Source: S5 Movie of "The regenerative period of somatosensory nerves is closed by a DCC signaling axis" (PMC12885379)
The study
The authors use a laser to cut the centrally-projecting axon of a single dorsal root ganglion (DRG) in living, anaesthetised zebrafish larvae, film the following day, and test what DCC, cAMP and Rac1 signalling do after the injury.

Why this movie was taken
It is part of a set comparing growth cone actin under different treatments. The larva is 3 days post fertilization, Tg(sox10:Gal4 + myl7:GFP);(UAS:LifeAct-GFP), bathed in rp-cAMP, an antagonistic cAMP analogue. LifeAct-GFP (white) labels filamentous actin in DRG cells, including the growth cone. Single panel; per the methods, a maximum projection of a 40 µm z-stack, one frame every 5 min. Filming starts about 0.1 h after the cut; the printed clock runs from 0 to 23 h (the caption says 22 h). The red open circle is the authors' mark for the growth cone, added while they track it. Scale bar 10 µm.

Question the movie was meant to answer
With rp-cAMP present, what do the cut axon and the actin in its growth cone do over the day after injury?

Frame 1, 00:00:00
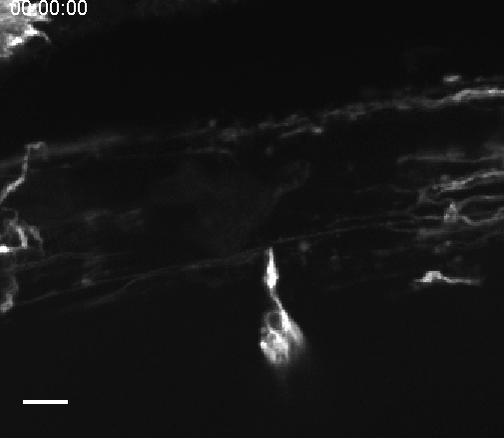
A dorsal root ganglion holds sensory neuron somata beside the spinal cord. Each neuron sends one axon branch to the skin and a central branch dorsally, through the dorsal root entry zone, into the cord, where it normally carries touch signals to spinal circuits. Here the ganglion is a compact cluster of LifeAct-GFP-positive cells, with F-actin outlining rounded somata. The fainter longitudinal fibres above it are probably sox10-lineage processes in and around the cord, such as sensory axons or oligodendrocyte-lineage cells; the label alone cannot separate them.

The laser has just cut the central axon. What remains attached is a stalk about 14 µm long that swells into an intensely F-actin-rich spindle and tapers to a point near the lowest longitudinal fibre. No continuation into the cord can be traced with confidence. Within minutes of a cut, axons generally reseal and reorganise their cytoskeleton, so the spindle may be an early injured tip, or actin already present in the axon; one frame cannot tell.

To re-enter the cord, the stump must build a growth cone whose actin drives advance and, in developing DRG axons, forms invasive protrusions at the entry zone. Rp-cAMP should dampen cAMP/PKA signalling, so the test is whether this tip can assemble, sustain and use such actin.

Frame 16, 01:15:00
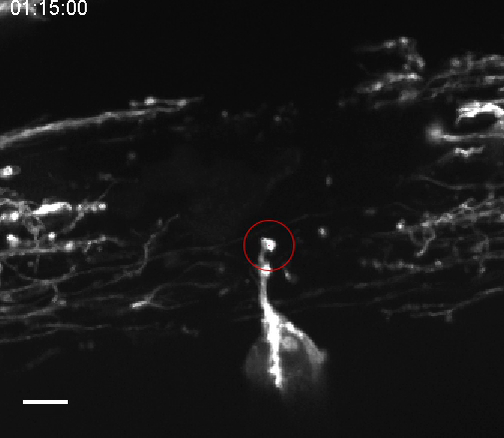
The cut axon is reorganising its actin into a compact growth cone rather than advancing. The F-actin spindle put out a short side spur by about 25 min, then narrowed by 40 min to a small knob below a thin tip. By 01:15 a new F-actin focus about 3 µm across caps the end, with a second focus just below it, and the authors now mark this tip as the growth cone. So the spindle was not a stable actin store, and under rp-cAMP the stump can still gather actin at its end, probably by local polymerisation after resealing. The tip has barely moved relative to the ganglion, and one focus does not show invasion.

Directly dorsal to the ganglion, the uppermost longitudinal tract has come apart. It was a nearly continuous, finely beaded line at the start; from about 00:35 it ended in separated fronts with only faint beads between them. In zebrafish the dorsal longitudinal fasciculus carries DRG sensory axons (PMC9207214), so the beads may be degenerating axon, including this neuron's own severed branches, or tissue hit by the laser. Both fronts stay in focus, which makes a shift of imaging depth an incomplete explanation.

In the ganglion, a continuous F-actin-rich band now runs from the stalk between dimmer, rounded somata; it could be a neuronal process or a glial cell.

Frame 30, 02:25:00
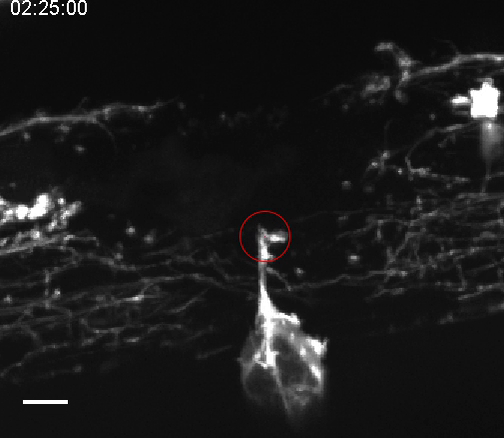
The cut axon's growth cone is now exploring sideways rather than advancing. Its F-actin focus flattened, shrank back by 01:40, then opened into two arms at 02:00; by 02:25 one arm projects about 5 µm along the cord axis, almost at right angles to the stalk. Rp-cAMP therefore has not blocked actin remodelling here, but the tip has gained at most 1-2 µm relative to the ganglion. Actin that polymerises without stable adhesion or microtubule support would probably behave this way; an invasive protrusion should instead persist and point into the cord.

Within the ganglion, the F-actin band has shortened to a branched foot, and actin-rich knobs have appeared on the margin. Such reshaping suits a motile glial cell, though a neuron is not excluded.

Nearby, a very bright sox10-lineage cell has become compact, and its bulb-ended process faded just after 02:05, suggesting withdrawal. Lower longitudinal fibres again cross near the stalk, but the dorsal tract keeps a gap of roughly 25 µm right above the ganglion, still holding faint beads. Its loss is therefore lasting so far, which fits axon degeneration or laser damage better than a passing change of depth.

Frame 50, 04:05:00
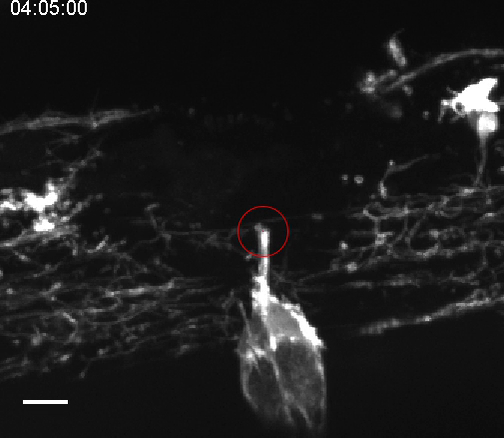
The cut axon's growth cone has abandoned its sideways probe and drawn its actin back into line with the stalk, still without advancing. The lateral arm thinned and tilted by 02:40, shrank to a stub by 03:00, lingered as a small fork until 03:30, then disappeared. A single F-actin column about 5 µm long now fills the end, with the tip essentially where it was. This supports the earlier idea of poorly anchored protrusions. The column now points toward the cord, but an invasive structure would have to persist and gain ground.

Actin turnover is at least as vigorous nearer the ganglion. The branched foot has given way to an irregular F-actin collar around the stalk base, while the marginal knobs merged into a bright edge that bristled with fine protrusions from 03:15 to 03:50, then smoothed. These may be glia reshaping around the neurons.

The bright sox10-lineage cell has spread finger-like protrusions again by 03:45, so its compaction was a passing state. Its long bulb-ended process has not come back, so that process either withdrew or left the imaged depth.

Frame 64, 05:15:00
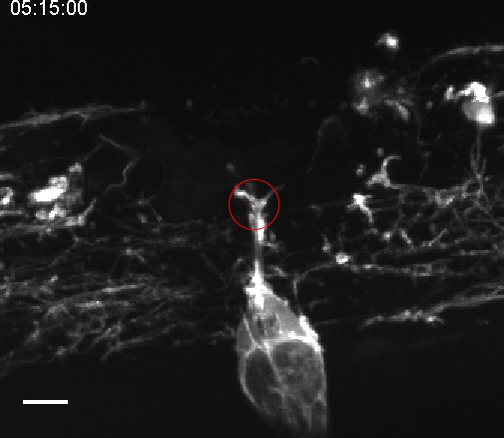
The cut axon has made its first clear net advance, so the earlier stall under rp-cAMP was not a fixed block on growth. A faint, thin process reached several micrometres dorsally beyond the F-actin column by 04:30. By 04:50 the growth cone had a bright curved arm along a similar path, still extended at 05:05. By 05:15 that arm had pulled in and a second had opened opposite it, leaving a fork about 5 µm beyond the old tip while the ganglion stayed in place.

This order suggests that an exploratory protrusion led and the growth cone consolidated behind it, probably as adhesions held and microtubules followed. The column persists below the fork, but its renewed splitting argues against a stable invasive protrusion. The projection hides depth, so crossing the longitudinal fibres does not prove cord entry.

On the ganglion's margin, the bright actin edge broke up from 04:40 and partly dispersed, consistent with continuing reshaping of probable glia.

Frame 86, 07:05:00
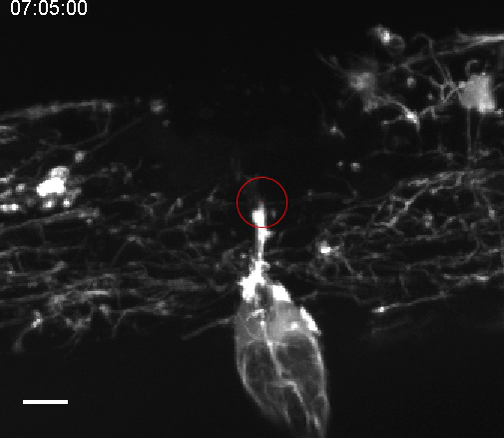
The cut axon's growth cone has spread, failed to hold its ground and collapsed into a blunt stump, giving back much of its recent advance. By 05:50 the fork had become a crossbar of F-actin about 10 µm wide, lying along the cord axis rather than pointing into it. It persisted as two arms until 06:30. By 06:45 the arms had withdrawn, and by 07:05 the tip had dropped about 4 µm while the ganglion stayed put. The earlier suggestion that the growth cone had consolidated now looks too strong. Under rp-cAMP it still polymerises actin readily, but probably lacks the anchorage to keep protrusions. The stalk brightened as the arms shrank, consistent with actin accumulating there.

The collapse is not complete, however. A faint, thin process has reached dorsally ahead of the growth cone on much the same line since 04:20, and it is seen again from 06:45, extending beyond the stump. A small side spur, first seen on the shaft at 04:50, also outlasts the fork. So the actin-rich head was dismantled while finer extensions survived.

The bright sox10-lineage cell has traded its intense actin clumps for a rounder body amid branching processes, which favours an oligodendrocyte-lineage identity.

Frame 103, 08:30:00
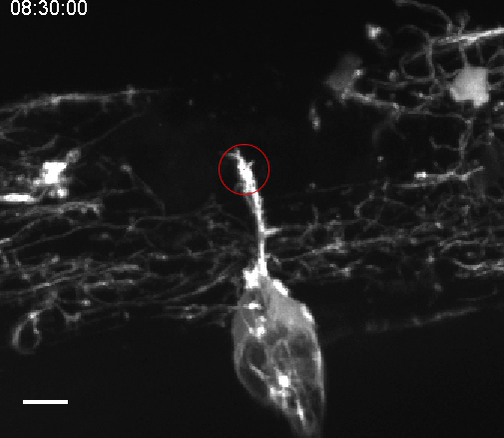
The cut axon has switched from repeated collapse to sustained growth, extending its tip roughly 11 µm beyond its 07:05 position once ganglion drift is discounted. The faint, thin process that outlasted the collapse still led dorsally at 07:20. The F-actin-rich end narrowed and hooked along much the same course by 07:50, then kept gaining ground to 08:30, when the whole shaft had lengthened behind a growth cone bearing short filopodia. The order suggests that the head rebuilt itself along an extension already in place. Such persistence implies that adhesions now hold and microtubules probably fill the new shaft, so my 07:05 suggestion of poor anchorage describes a passing state. Rp-cAMP at this dose does not prevent regrowth.

The axon crosses the level of the lower longitudinal fibres without turning along them, so it may be growing over the cord surface; the projection cannot settle entry. The side spur on the shaft, at the same height above the ganglion as the one seen before the collapse, lengthened to about 8 µm by 08:15 and shrank to about 4 µm by 08:30. It could be a nascent branch, although overlap with crossing fibres may exaggerate its length.

Inside the ganglion, the long F-actin band has broken into bright clumps, consistent with continuing remodelling of probable glia.

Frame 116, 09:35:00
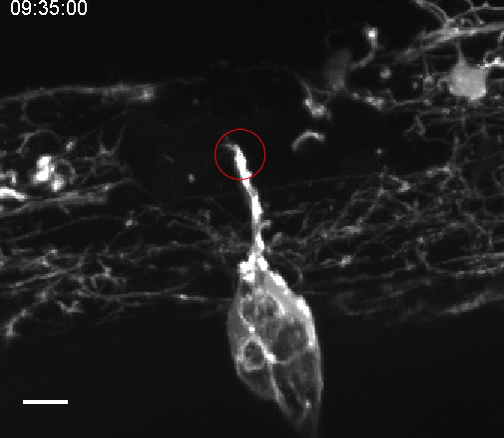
The cut axon's growth cone has gone from steady growth back to probing, ending with almost no net gain once ganglion drift is discounted. A fine filopodium reached about 9 µm along the cord axis at 08:40, then gave way to short ones. By 09:00 the tip had gained about 3 µm and carried filopodia on both sides, but by 09:25 these had withdrawn and the gain was lost. The shaft held, unlike in the 07:05 collapse, probably because microtubules now support it.

The shaft's side spur lengthened to roughly 9 µm between 08:40 and 09:00, then shrank to a stub, so it was a transient protrusion, not the nascent branch I suggested. Rp-cAMP thus leaves filopodial assembly and turnover intact here.

In the ganglion, an F-actin-rich process curved around a rounded cell by 09:00, and by 09:35 tightened rings surrounded it and neighbouring cells. This resembles glia wrapping somata, though the cells' own cortical actin or engulfment of a dying cell remain possible.

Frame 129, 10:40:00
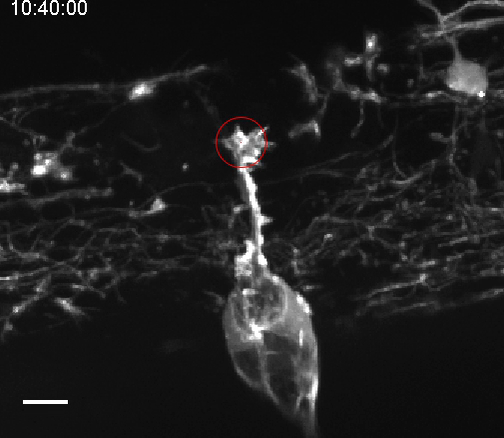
The cut axon's growth cone has changed from a narrow, probing tip into a broad, frilled one, while advancing only about 2-3 µm. The hooked end began to widen at 09:55 and sent a filopodium along the cord axis by 10:20. By 10:40 an F-actin-rich head about 8 µm wide bears short filopodia on several sides and sits on a thinner shaft. Under rp-cAMP the tip can still build a branched-actin-like network, probably Rac/Arp2/3-driven, but spreading in all directions fits pausing or searching better than one invasive protrusion.

The shaft's side spur reached about 6 µm again at 09:45, then shrank. Its recurrence at one site suggests a local protrusion hotspot rather than a one-off.

In the ganglion, the ring around the small lower cell had broken into clumps by 09:45, so it was not stable wrapping. An F-actin cup then grew around the uppermost soma region, became one smooth contour by 10:30, and dimmed. Glial enclosure or engulfment is possible, but unproven.

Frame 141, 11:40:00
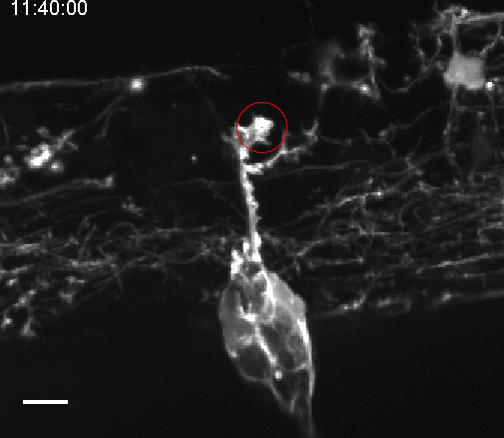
The cut axon's growth cone has turned along the cord axis and gathered its actin on that side. The frilled head had spread sideways by 11:00, and by 11:40 a compact F-actin mass sat about 4 µm to one side, joined to the shaft by a bend. Dorsal gain was only about 2 µm after allowing for ganglion drift, so under rp-cAMP the tip is steering rather than showing clear invasion. Actin probably assembled on the favoured side as it was lost on the other.

Sox10-lineage processes now approach from two directions. On the favoured side, one looped near the growth cone at 11:00, then reshaped; by 11:40 it appears continuous with a new spur that emerged just below the head, suggesting contact. On the other side, a dim strand runs obliquely from the front of the broken dorsal tract down to the head, and is clearest around 11:15. It could be a neighbouring sensory axon or an oligodendrocyte-lineage process; overlap in depth remains possible for both. The tract front itself has extended over the head, so the gap in the tract is narrowing from one side.

In the ganglion, the dimmed contour around the uppermost soma brightened again at 10:50, and a thick F-actin band crossed the shoulder at 11:00, then thinned. Such pulses fit dynamic glial or cortical actin better than completed enclosure.

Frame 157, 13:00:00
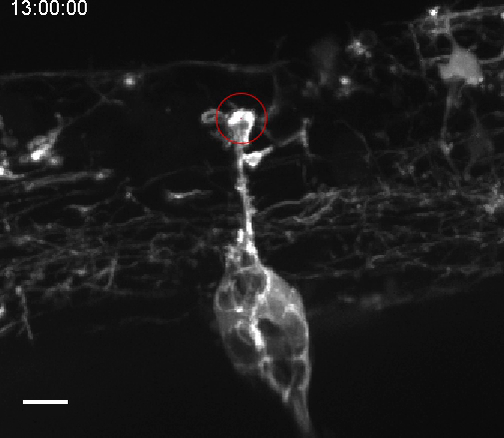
The cut axon has stopped gaining ground, and its growth cone has undone the turn seen at 11:40. The lateral F-actin mass drew back from 11:55, and the head had broadened into a lobed, bilateral form by 12:20-12:35. It became compact over the shaft by 12:45. By 13:00 it is a hooked cap, with a faint loop about 3 µm across on the side opposite the earlier turn; this is probably a curled protrusion or ruffle, though shed membrane is possible. Tip height barely changed once ganglion drift is discounted, so under rp-cAMP actin still reassembles quickly without producing a lasting direction or clear invasion.

Meanwhile the broken dorsal tract is being rebuilt above it. The tract front grew about 9 µm further across the gap between 11:40 and 12:40 and now passes over the growth cone, leaving the cut axon about 9 µm short of it. These are probably neighbouring sensory axons or oligodendrocyte-lineage processes, so growth along this part of the cord is possible even where the cut axon has stalled.

The spur below the head has persisted as a bulb. The neighbouring sox10-lineage process separated from it by 12:20, then met it again by 12:35, with the bulb tapering onto the process through 13:00. Re-meeting at one site favours intermittent contact, but depth overlap remains possible.

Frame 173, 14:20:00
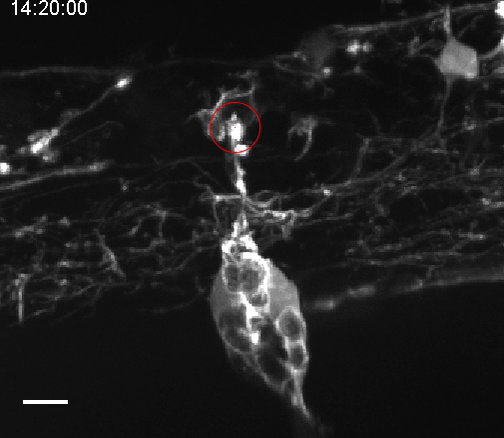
The cut axon is pruning its distal protrusions rather than growing. By 13:15 the neighbouring sox10-lineage process had parted from the spur, so their contact, if real, did not last. The spur then flattened, drew in against the shaft by 13:55 and is now a small bump. The head narrowed to a compact F-actin knot, and its bright end is about 1-2 µm lower.

The dorsal tract closed its gap over the same period: by 13:15 it runs across above the growth cone, about half a day after it broke. A strand also dropped from the tract to the shoulder of the head at 13:05-13:15. From 13:55 a dim, branched veil arched above the head. Because that strand came from the tract, the veil may belong to neighbouring axons or oligodendrocyte-lineage cells; growth-cone filopodia are still possible, so I would not count it as advance. The faint loop beside the head enlarged slightly, then collapsed into frilly membrane by 13:25, which favours a curled protrusion over shed membrane.

The lower shaft has lost F-actin while branched longitudinal processes gather where they cross it, perhaps contacting it.

In the ganglion, a bright ring about 8 µm across had given way to two smaller ones by 14:05, as F-actin strengthened around the uppermost somata and at the stalk base. Glial wrapping or engulfment remains possible.

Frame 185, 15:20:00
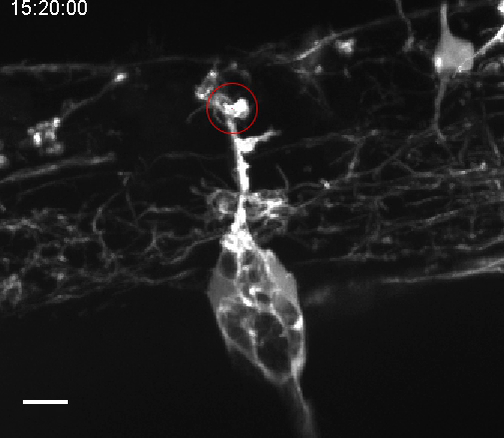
The cut axon has resumed growing at its tip, so the pruning seen at 14:20 was a pause rather than the start of retraction. The F-actin head moved up quickly by 14:30, then slowly, gaining about 3 µm after drift. The lengthening lies between the shaft spur and the head, which fits tip extension rather than the whole axon being pulled. From 15:00 the head spread along the cord axis into a two-lobed mass, again without clear invasion.

The spur I described as being pruned regrew from the same site, reaching about 7 µm by 15:10. This supports a persistent protrusion hotspot, which could yet become a branch. The lower shaft regained F-actin too, so its earlier dimming was reversible.

The veil above the head formed loops, then clumped beside it; it may be growth-cone membrane or a neighbouring process. Where the shaft crosses the longitudinal processes, frilled loops now flank it, perhaps contacting glia.

In the ganglion, the bright rings shifted and faded to thin outlines while the stalk-base collar compacted, arguing against stable wrapping.

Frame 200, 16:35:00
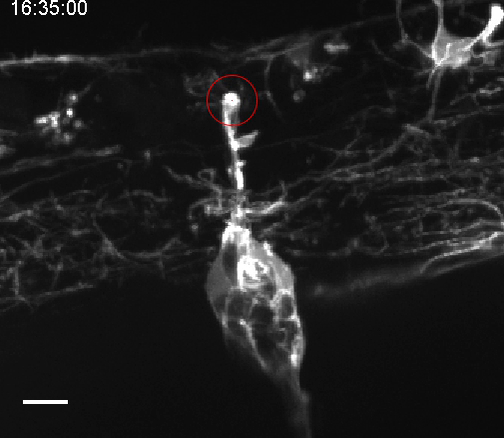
The cut axon's growth cone has stopped exploring and drawn its F-actin into a compact knob, with less than 1 µm of net gain after drift. The two-lobed head opened into a broad hook by 15:45, then its arms withdrew to leave a lumpy mass by 16:20 and a round cap by 16:35. The distal shaft brightened as the head compacted, consistent with actin redistributing into it. Under rp-cAMP the tip still holds its ground, but earlier compaction was reversible, so this need not mean permanent arrest.

The spur shortened by 15:45, then partly re-extended as a wedge by 16:35, so it has not become a branch. Beside the head, the neighbouring loop rounded into a thin-walled ring near 16:10, then faded. The frilled loops flanking the lower shaft resolved into longer, straighter processes, suggesting active probing, perhaps by glia.

In the ganglion, an elongated F-actin contour enclosed an upper soma region by 16:00, then gave way to a dense whorl by 16:35. This could be contracting glial wrapping or engulfment, but no clearance is visible.

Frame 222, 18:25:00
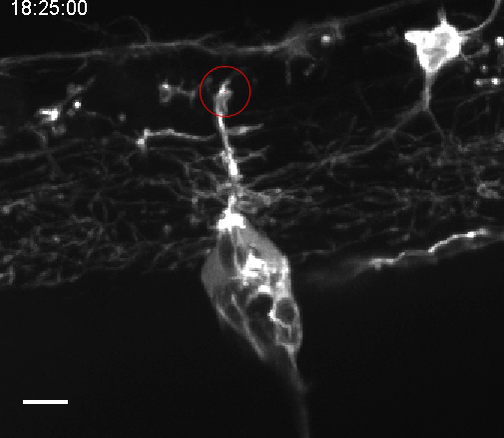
The cut axon's growth cone has lost its dense actin cap, slipped slightly and then recovered, so it nets almost no growth. The knob was gone by 16:55, the tip sat about 1-2 µm lower at 17:10, and the distal shaft stayed thin and dim until 18:05. By 18:25 a fainter, pointed tip had regained the height, less than 1 µm beyond its 16:35 level after drift. Compaction thus ended in actin disassembly rather than advance, but under rp-cAMP the shaft still held.

A new process about 16 µm long now meets the shaft opposite the spur. Its hooked far end was visible first, and its link to the shaft became clear only from 17:50, so a neighbouring glial-like cell reaching in is likelier than an axon branch; crossing at another depth is possible. The veil beside the head is now a separate knot, favouring a neighbour's process too.

In the ganglion, the whorl opened into two rings by 17:10, broke up, re-formed and clumped, arguing against steadily tightening engulfment.

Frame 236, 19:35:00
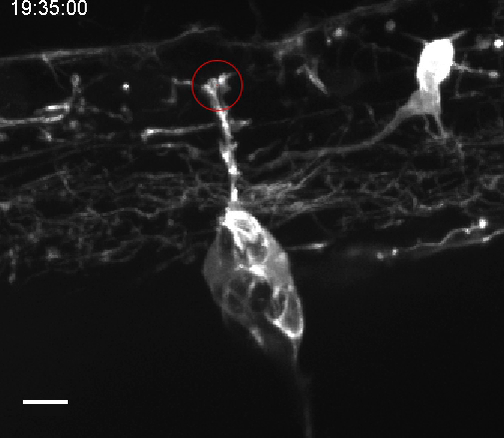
The cut axon has rebuilt the actin-rich growth cone it lost, but the new structure is again spreading rather than advancing. The pointed tip rounded into a small loop by 18:35, opened into a fork at 18:50-19:00, and by 19:35 formed a lobed F-actin head about 6 µm wide along the cord axis. Net gain is only about 1 µm. Even 19 h into rp-cAMP, the tip can therefore reassemble actin after dismantling it; what it probably lacks is persistent, directed protrusion.

The process meeting the shaft straightened, and from about 19:10 it lines up with the spur on the far side. Part of what I called the axon's spur may therefore belong to a neighbouring cell's process crossing the shaft.

The bright sox10-lineage cell has begun to move its soma. Between 19:00 and 19:30 it lengthened toward its main process, which leads to the DRG axon, and its dimmer, probably nuclear centre shifted about 7 µm that way, while dense F-actin built up around and behind it. That arrangement suggests rear contraction.

In the ganglion, the F-actin clump became a lattice-filled oval by 19:10, then a crescent nearer the stalk, and finally a looped cap merging with the collar. This apparent dorsal shift suggests a motile glial cell, though successive cortical actin pulses could look similar.

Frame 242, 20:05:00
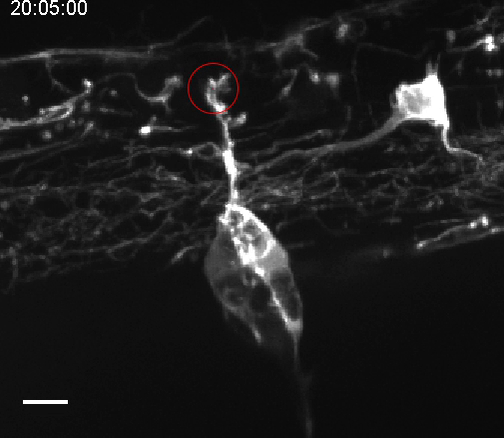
The cut axon's growth cone is remodelling in place again, with no net advance and perhaps 1 µm lost once ganglion drift is discounted. Its lobed F-actin head opened into a curved, two-armed fork by 19:50 and still has that form at 20:05. Under rp-cAMP, actin turnover continues without a lasting direction. The distal shaft has thinned while its lower part has brightened, probably reflecting local actin redistribution.

The process that met the shaft from the side withdrew by 19:45 to a bright bulb with a faint tail, yet the opposite spur stayed on the shaft as a knob. That weakens my 19:35 suggestion that the spur belonged to a neighbour.

The bright sox10-lineage cell continues the soma movement begun before 19:35. By 19:45 a dimmer, probably nuclear swelling sat in the base of the main process, clear of the F-actin-rich cap behind it; the cap then drew in after it from 19:50, leaving an angular body at 20:05. Because the dim part led and the actin followed, soma translocation is likelier than simple rounding up, with actomyosin contraction at the rear a plausible motor.

In the ganglion, the lower ring narrowed to a strand while a new contour strengthened around an upper soma, consistent with glial or cortical remodelling.

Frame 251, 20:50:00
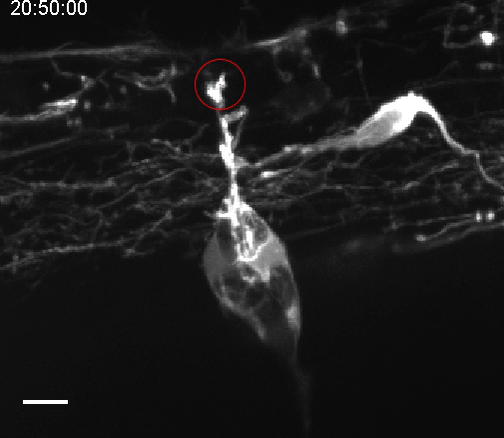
The bright sox10-lineage cell takes a second step along its main process toward the DRG axon, by what looks like nucleokinesis. It rounded up by 20:20. By 20:30 its dimmer, probably nuclear region had slipped into the process base, and by 20:50 this region lay about 9 µm along, in an elongated soma. Dense F-actin stayed behind it and the trailing process thickened, again suggesting rear actomyosin contraction pushes the nucleus. Pausing, rounding and stepping is a known pattern for migrating cells, and uninjured zebrafish larvae have oligodendrocyte progenitors that contact the dorsal root entry zone as they migrate (PMC9207214); that fits, but identity and any response to the injury remain unproven.

The axon's growth cone gained nothing. Its fork condensed, reopened by 20:30 and is now a compact, lobed F-actin mass on a thin neck, so under rp-cAMP it keeps remodelling in place. The spur widened into a small loop rejoining the shaft, while the withdrawn neighbouring bulb vanished.

In the ganglion, an F-actin ring outlined a lower soma region within five minutes at 20:10, narrowed by 20:20 and was largely gone by 20:30. Such speed suits a cortical actin pulse or transient glial constriction better than stable wrapping.

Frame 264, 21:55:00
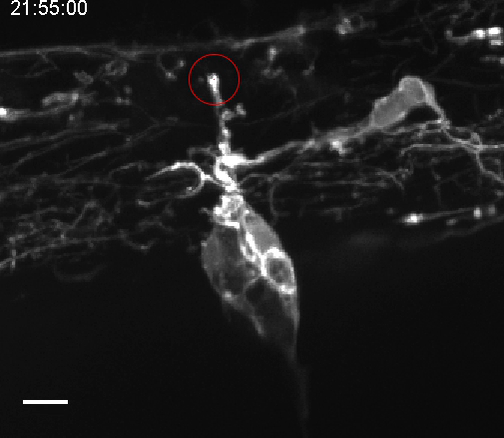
The cut axon's growth cone has shed most of its F-actin without growing. The lobed mass narrowed by 21:00, was a thin rod by 21:20 and ends as a small knob at essentially the same height, on a thinner, beaded distal shaft. Under rp-cAMP, actin assembly at the tip is waning again while the axon holds its position.

Activity has moved to the lower shaft. An F-actin patch grew by 21:10 where the neighbouring sox10-lineage cell's main process meets it; from 21:20 fine processes fanned out there, and one became a bright curved arm about 12 µm long. This suggests glial contact and probing, but axonal sprouts or depth overlap remain possible.

That cell's translocation stalled: its rear F-actin dispersed by 21:20 and its soma slipped back about 2-3 µm, so the earlier nucleokinesis was not sustained.

In the ganglion, the F-actin band clumped by 21:10, stretched ventrally as a strand, and by 21:55 bears a ring around one lower soma, consistent with glia extending along and around neurons.

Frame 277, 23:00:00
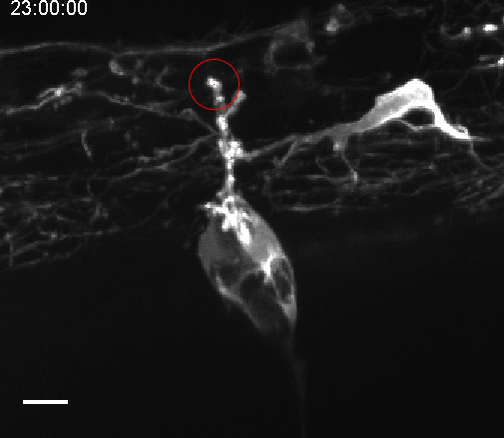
The cut axon ends the day holding its regrown shaft but not extending it. The growth cone stays a small, hooked F-actin knob and loses about 1 µm, while the shaft below thins into beads, fitting low actin assembly at the tip without collapse. The stalk now reaches roughly 27 µm above the ganglion against about 14 µm at the start, so under rp-cAMP it regrew, mainly in one early burst, and kept remodelling actin without clear cord invasion. The tip still lies about 7 µm below the rebuilt dorsal tract, so in this view it has not rejoined the sensory pathway. Untreated injured DRG axons usually withdraw a second time and lack a dorsal axon after a day (PMC6996490), so a shaft still standing at 23 h is notable, although one movie cannot assign it to the drug.

On the lower shaft, the curved arm withdrew by 22:30, as a loop formed at the neighbouring cell's contact. Fine processes there persisted longer, probably glial probing. That sox10-lineage cell budded a side branch at 22:15, which fanned out by 22:40 and thinned by 22:50. F-actin then surged in its soma and trailing process, perhaps renewed rear contraction, but without clear translocation.

In the ganglion, the F-actin ring around a lower soma broke up, re-formed as a thick arc at 22:30 and ended as a junctional star, favouring recurrent pulses over stable wrapping.

